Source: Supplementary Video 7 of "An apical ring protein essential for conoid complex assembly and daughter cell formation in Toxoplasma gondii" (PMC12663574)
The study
The authors study proteins of the conoid complex, the tubulin- and ring-based structure at the apical end of the parasite Toxoplasma gondii. They delete the genes for individual proteins, including one they call ASAF1, and test what each does.

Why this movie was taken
To follow living parasites growing inside human foreskin fibroblasts with or without the asaf1 gene. All are loxP asaf1-SYFP2 parasites; rapamycin (+Rapa) induces deletion of asaf1, and -Rapa is the non-induced control. Four panels: left -Rapa, right +Rapa; top IMC1-mCherry (endogenously tagged; IMC, inner membrane complex), bottom mCherry-tubulin (transiently expressed extra copy). Widefield fluorescence, 100x, shown in greyscale with signal dark on a light background. Images every 30 min; recording began about 8 h after inoculation (IMC1) or after induction (tubulin). Each panel has its own clock in hours, and the clocks do not run together: the last frame reads 10.0 h in both top panels, 5.5 h bottom left and 0.0 h bottom right, so panels may play in turn (unsure). Scale bars 5 µm.

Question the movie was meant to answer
Does deleting asaf1 change how the parasites replicate, as seen with IMC1 and tubulin, and if so, how?

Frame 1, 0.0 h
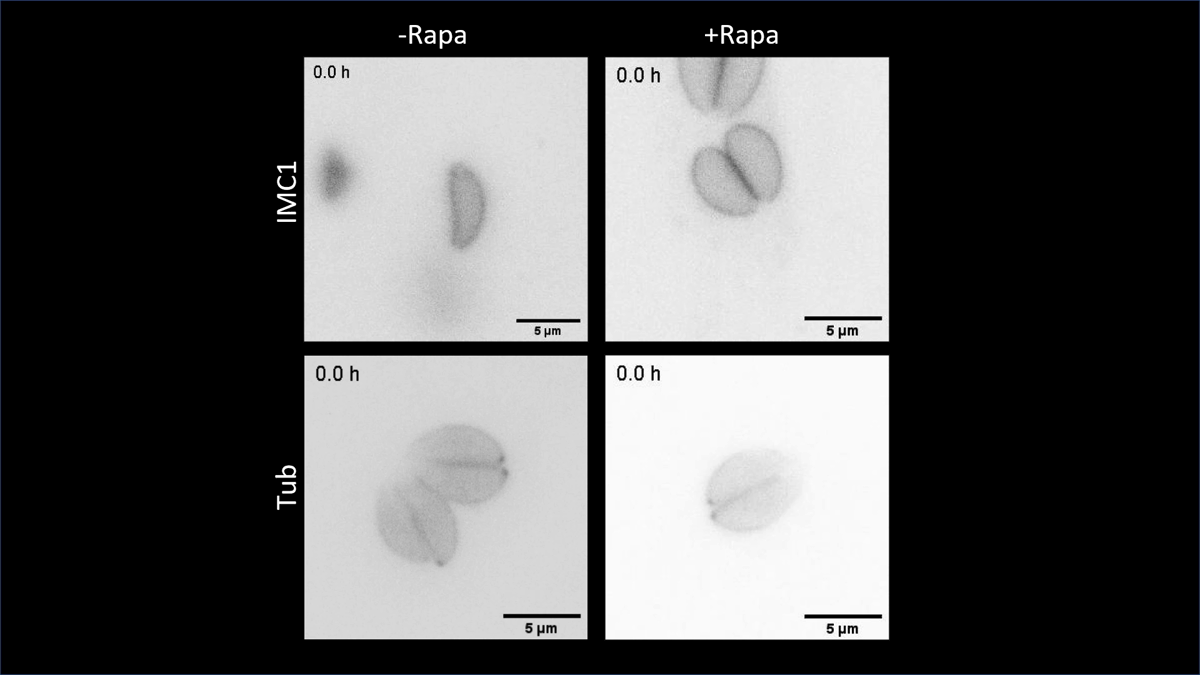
These are Toxoplasma tachyzoites growing inside human fibroblasts, where each normally lives in a parasitophorous vacuole and divides by endodyogeny: two daughters are built inside an intact mother, which they then consume. In other work, each daughter starts near the duplicated centrosome as an apical tubulin complex (conoid and rings). Subpellicular microtubules and the inner membrane complex (IMC) then extend backward from it, enclosing a nucleus and organelles. IMC1 belongs to the filament network beneath the IMC, so it outlines mothers and should reveal internal buds. Tubulin marks the conoid, the cortical microtubules and the spindle. The experiment asks whether this assembly survives loss of ASAF1.

All clearly resolved parasites appear to be between rounds of budding: IMC1 lines their periphery, with no daughter scaffolds inside. The focused control is a single crescent, while induced parasites lie in pairs, their IMC1 signal adding up where the two cortices meet. Tubulin gives a faint whole-cell signal with dense apical spots, probably conoids, in two control pairs and one induced pair. The induced parasites therefore look normally built so far, perhaps because their apical complexes formed before ASAF1 ran out; ASAF1 itself is not shown. Starting stages differ, so later cell numbers alone cannot compare growth.

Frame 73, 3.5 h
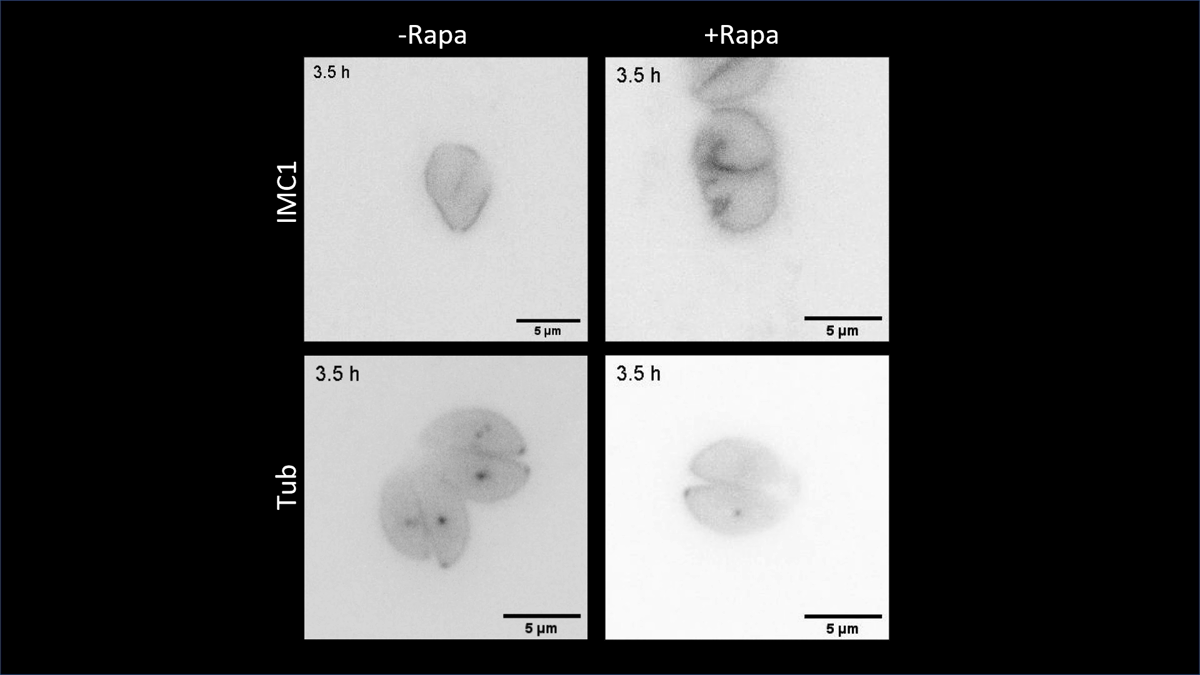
Parasites in both conditions have entered a round of division, so loss of ASAF1, if the protein is already depleted, has not blocked the start of budding. For about 2 h they mainly grow, visible as broadening cell bodies. In the control pairs, one faint internal tubulin focus per parasite appears between 2.5 and 3.0 h, and by 3.5 h these are denser, one of them doubled, while mother conoids persist at the apex. These are probably spindles or the first daughter apical complexes, and their near-simultaneous appearance suggests linked cell cycles. The induced tubulin pair keeps pace: both parasites hold one focus at 3.0 h, although only one is in focus at 3.5 h.

In the induced IMC1 pair, both mothers hold dense internal IMC1 from 3.0 h, clumped along one side rather than forming neat paired cups. Total IMC1 is no higher when the clumps first appear, then exceeds its earlier level by about 40% at 3.5 h. Infolded or newly turned maternal cortex may therefore contribute at first, with new cortex probably added to it; tilted buds could look similar. The control IMC1 parasite broadens without visible buds, but by 3.5 h its cortex is interrupted on one side and a faint streak crosses the interior. It may therefore be ending a division rather than starting one.

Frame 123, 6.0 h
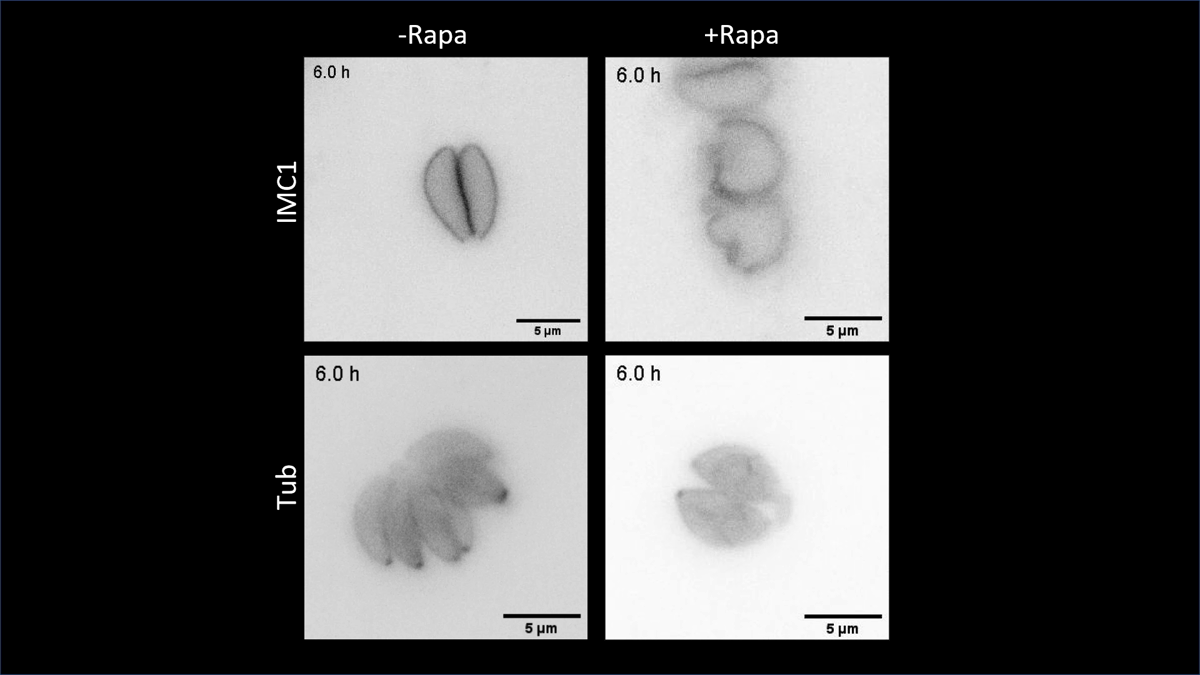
The control parasites complete endodyogeny, whereas the induced ones start but produce no recognisable daughters. In the control tubulin vacuole, single or paired foci become several per mother by 4.0 h, then small domes, and by 5.0 h elongated daughters that fill the mothers. From 5.5 h slender daughters are emerging, with dense apical spots, probably new conoids, at their free ends. The control IMC1 parasite is two slim cells at 4.0 h, together no larger and no richer in IMC1 than the single mother, so one cell has been partitioned into two. Their IMC1 then rises about 2.5-fold by 6.0 h, as expected for maturing daughters, which keep adding cortex for about 2 h after emergence in other work (PMC4134349). The buds were probably missed because newly made IMC1-mCherry was still faint.

Both induced tubulin parasites hold foci at 4.0 h. One draws out into a short row by 4.5 h, and by 5.0 h both have spread into irregular dense patches instead of domes. Total tubulin signal rises about 1.7-fold between 4.0 and 6.0 h, at least as much as in the control, leaving two bodies with mottled tubulin and one clear mother conoid. The induced IMC1 pair stays as two swollen cells with indented, clumped cortex along one side, yet its total IMC1 roughly doubles from its level at 3.0 h. Tubulin and cortex are thus still supplied, but probably not organised into a daughter; delay remains possible.

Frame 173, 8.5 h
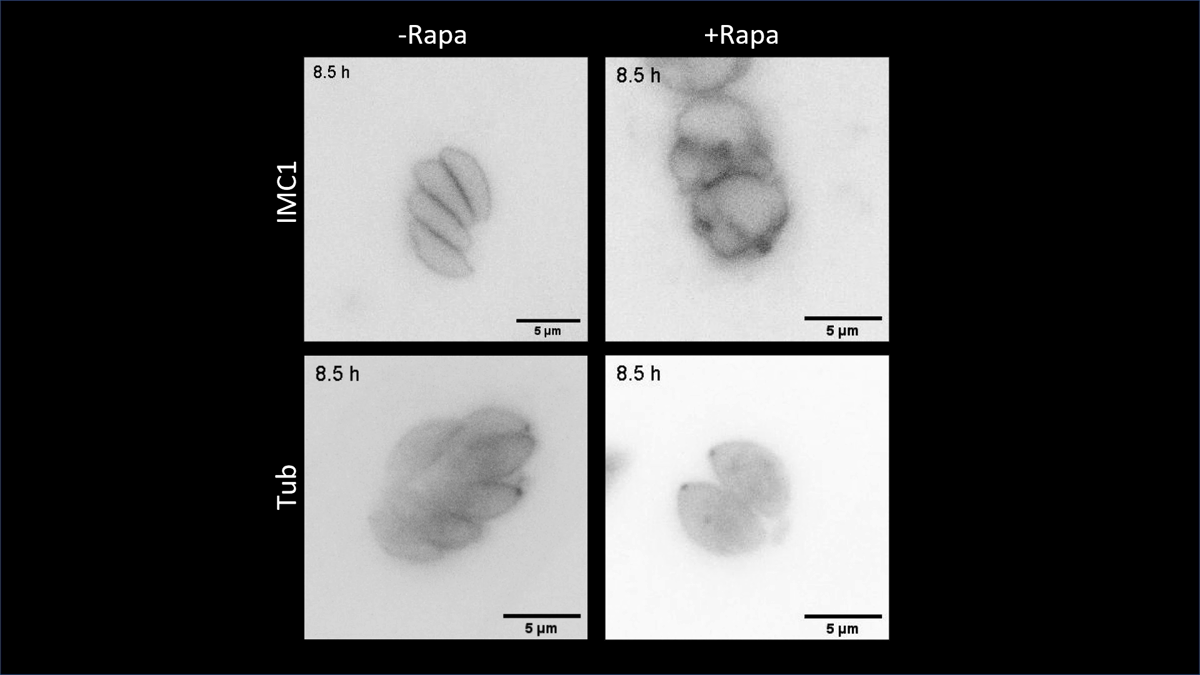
The control parasites finish another division and settle into their vacuoles, while the induced ones add cortex without making individual parasites. In the control tubulin vacuole, the new daughters shift from a fan into a tighter cluster, each clear conoid at a cell tip. The control IMC1 vacuole goes from two broad cells at 7.5 h to four slender ones by 8.5 h. At 8.0 h a dense curved strip and a small ring of IMC1 lie among fainter new cells, probably maternal cortex being shed. Total IMC1 and vacuole area barely change across this step, so existing mothers are being divided rather than hidden cells coming into view. Thirty minutes is too short for endodyogeny, so buds probably formed earlier but were too faint to see, or time points are missing.

In the induced IMC1 pair, denser clumps and curved partitions accumulate from 7.5 h, enclosing rounded, unequal compartments, and total IMC1 rises by about half over its 6.0 h level. Cortex assembly therefore continues but is disorganised, arguing against simple arrest. The induced tubulin parasites remain two, both mother conoids now clear. One shows a modest internal focus at 8.0 and 8.5 h, but total tubulin has stayed level since 6.0 h, so this may not be a full budding attempt; no daughter domes form.

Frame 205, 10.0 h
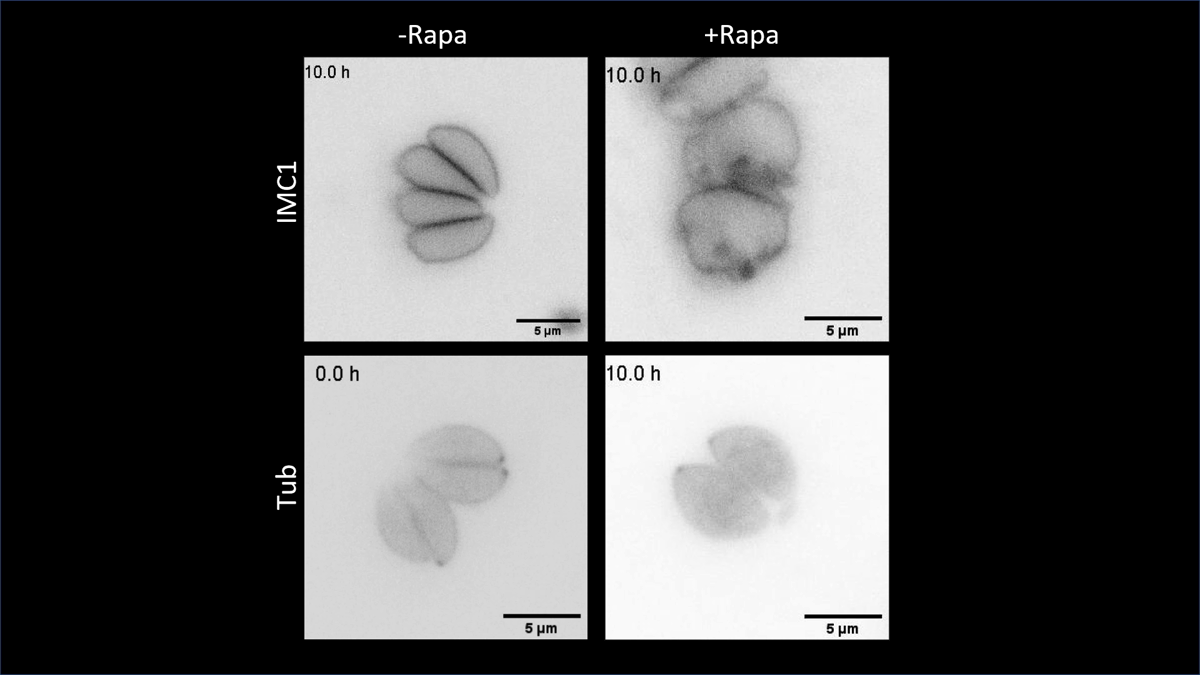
The control parasites have entered growth between divisions, while the induced ones still turn continuing cortex synthesis into no separate progeny. In the control IMC1 vacuole, four cells broaden into a fan without internal buds, and total IMC1 doubles within 1.5 h, so the young daughters are completing their cortex. In the control tubulin vacuole, the cluster loosens through 9.5 h, when one parasite shows a faint internal focus, possibly a new spindle. The four parasites shown now are the recording restarting at 0.0 h, not a loss of cells.

In the induced IMC1 pair, total IMC1 climbs by about 40% over the same period. Dense material gathers into a plate in one cell by 9.0 h, but the partitions in both become less distinct by 10.0 h, leaving swollen cells with clumps. These compartments therefore may not have been stable daughters, although a tilt or focus change could also hide them. The induced tubulin parasites keep their mother conoids, and the weak focus seen until 8.5 h is gone by 9.0 h. Total tubulin stays almost level, so this looks like an interval between budding attempts rather than another failed one.

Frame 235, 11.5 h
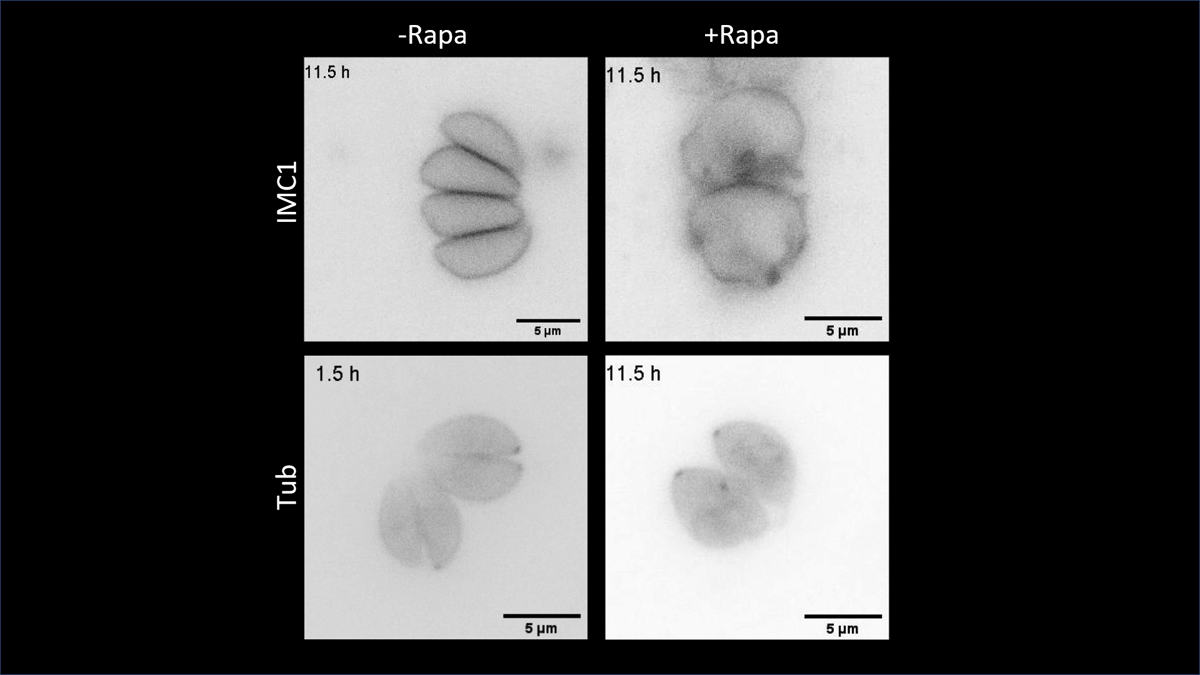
The control parasites keep growing between divisions, while the induced tubulin parasites begin another round without having produced progeny. In the control IMC1 vacuole, all four cells broaden evenly and lack internal buds; their area grows by about a third while total IMC1 stays nearly level, so the mature cortex is being stretched over larger cells rather than doubled. The control tubulin vacuole is replaying its early growth, so it adds nothing new.

In the induced tubulin pair, one parasite has two small foci at either end of a diffuse dense band at 11.0 h, then one distinct focus at 11.5 h, while both mother conoids persist. Total tubulin starts to climb after a plateau of about 4 h. This resembles the foci of 3 to 4 h, so spindle or microtubule-organising activity probably recurs even though no daughters were made. That fits a nuclear cycle uncoupled from budding, but nuclei are not shown, and a structure drifting through focus could look similar.

The induced IMC1 cells remain swollen, nearly twice as wide as individual control parasites, and their total IMC1 is also level. One has a scalloped cortex, and faint curved partitions are visible again beside a persistent dense clump. Some partitions therefore probably went out of focus at 10.0 h rather than disassembling, yet none matures into a separate parasite.

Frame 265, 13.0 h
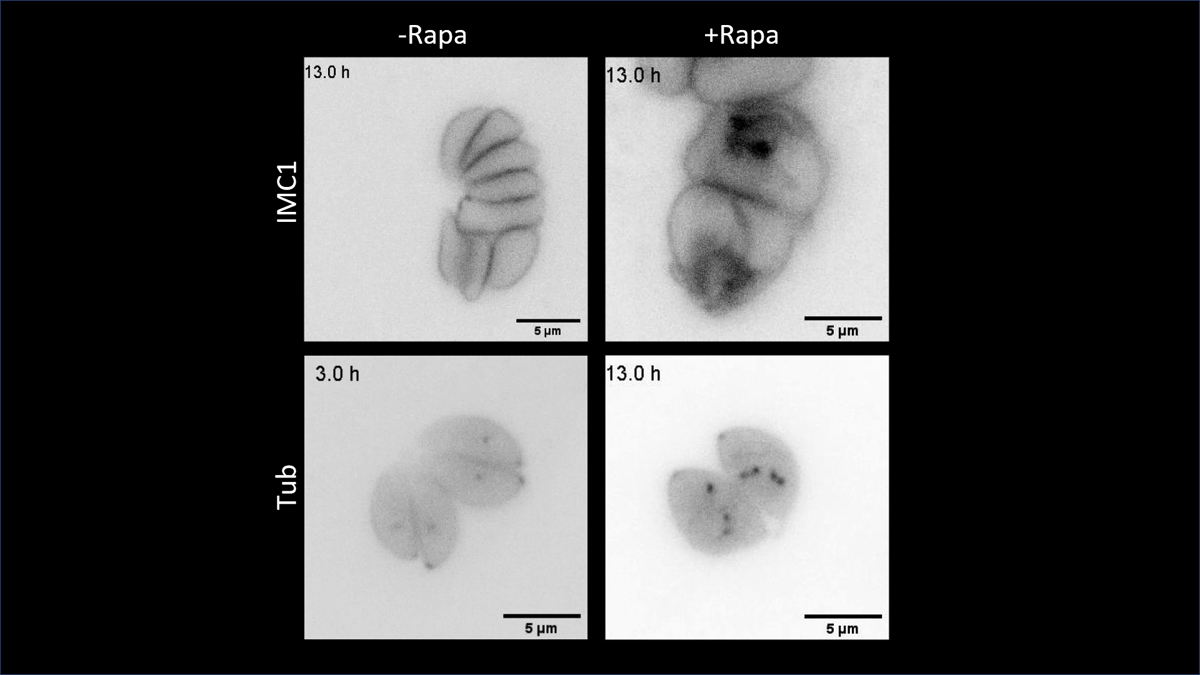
The induced parasites begin a more strongly marked round of daughter initiation without having divided. In the tubulin pair, both show faint foci at 12.0 h, then short doublets; by 13.0 h one holds two groups and the other a focus plus a separate pair, and total tubulin climbs by about a third. Several groups per cell suggest that spindles and associated apical-complex precursors have multiplied since the earlier failed round, supporting a nuclear cycle uncoupled from division. No domes extend yet.

The induced IMC1 cells gain large dense aggregates beside curved partitions from 12.5 h, and total IMC1 rises by about half within an hour, so cortical material is abundant but poorly shaped into daughters.

The control IMC1 vacuole divides again, from four broad parasites at 12.0 h to about eight slender ones at 12.5 h. The new cells are faint, while dense IMC1 gathers at their inner ends, probably the collapsing cortex of the mothers; it is gone by 13.0 h as the new borders strengthen. Other work also describes maternal cortex left behind and lost as daughters emerge (PMC4134349). Fresh daughter cortex being this faint would explain why buds were not seen beforehand, though unseen time points remain possible. Induced cortex thus surges just as the control divides. The control tubulin panel only replays early foci.

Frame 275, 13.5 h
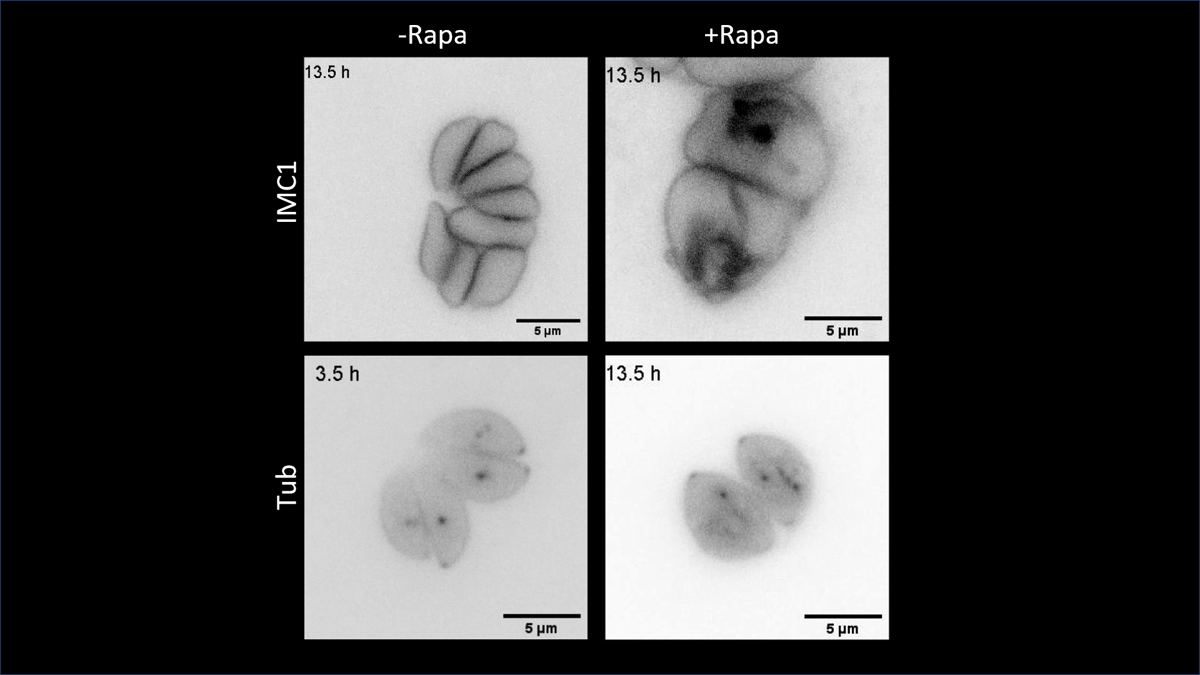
The induced parasites' new round of daughter initiation loses order instead of producing matched buds. In the tubulin pair, one parasite keeps a focus beside a short row of spots, but they are less discrete and partly joined into a line. The other retains one focus while its separate pair gives way to faint, curved, mottled tubulin. Total tubulin still climbs, so some microtubules are probably growing without being gathered into daughter domes. The pair has also shifted, so foci may have left the focal plane, and half an hour cannot yet separate failure from slow growth.

In the induced IMC1 pair, the aggregate in one cell resolves into an arch around a paler centre, while the other keeps its dense clumps. Cortical material can therefore curve, perhaps into a malformed bud, but encloses no recognisable daughter pair.

The roughly eight control IMC1 parasites broaden slightly, with sharper borders and no internal buds, consistent with growth after division. The control tubulin panel is still replaying.

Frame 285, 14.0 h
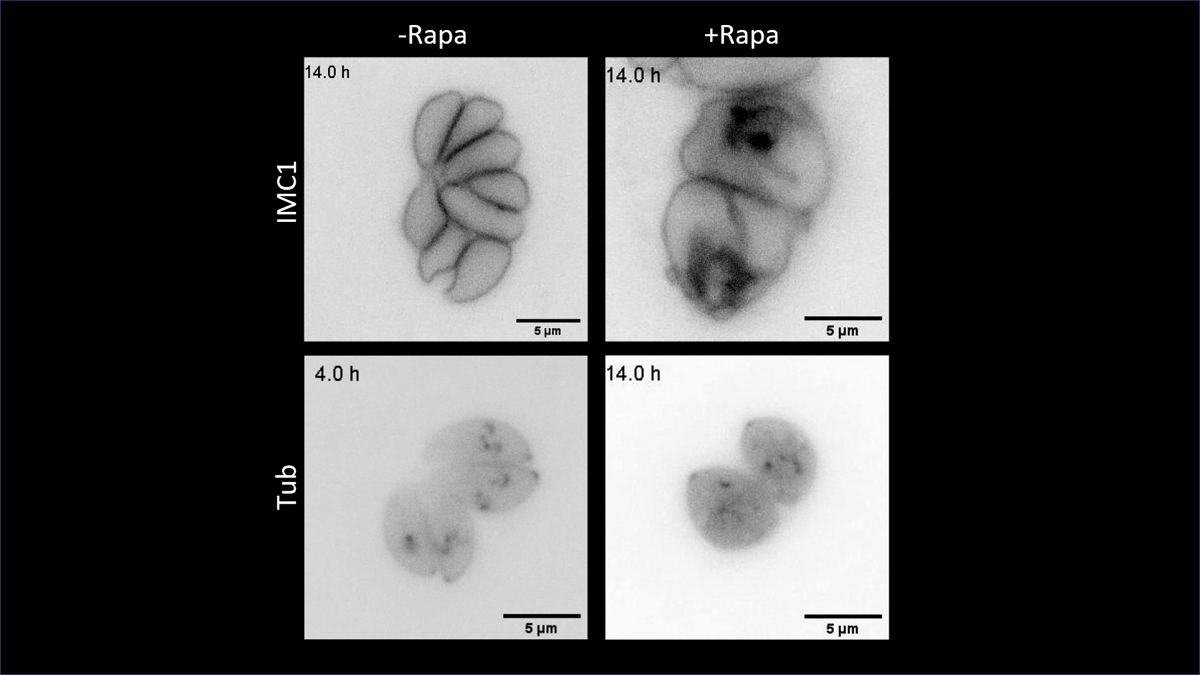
The induced parasites are still assembling tubulin, but into scattered spots and curved rows rather than buds. In one, a dense focus lies beside a bent chain of smaller spots. The other keeps a focus near its apical end over speckled tubulin with faint curved streaks, and total tubulin is about a fifth higher than at 13.0 h. The replaying control gives a useful yardstick: its foci have multiplied into clusters at 4.0 h and, as seen earlier, become elongated daughters by 5.0 h. The induced pair has had a similar hour since its groups appeared at 13.0 h without forming a dome, so slow growth is less likely. Probably microtubules are nucleated but not held together as a daughter scaffold, although small out-of-focus buds could be missed.

In the induced IMC1 pair, the arch and dense clumps persist almost unchanged and total IMC1 levels off, so this misplaced cortex is fairly stable but neither lengthens nor encloses a daughter.

The control IMC1 parasites stay bud-free and part at their outer ends while converging at the inner ones. This suggests a loosening rosette of separate cells, possibly joined at their basal ends.

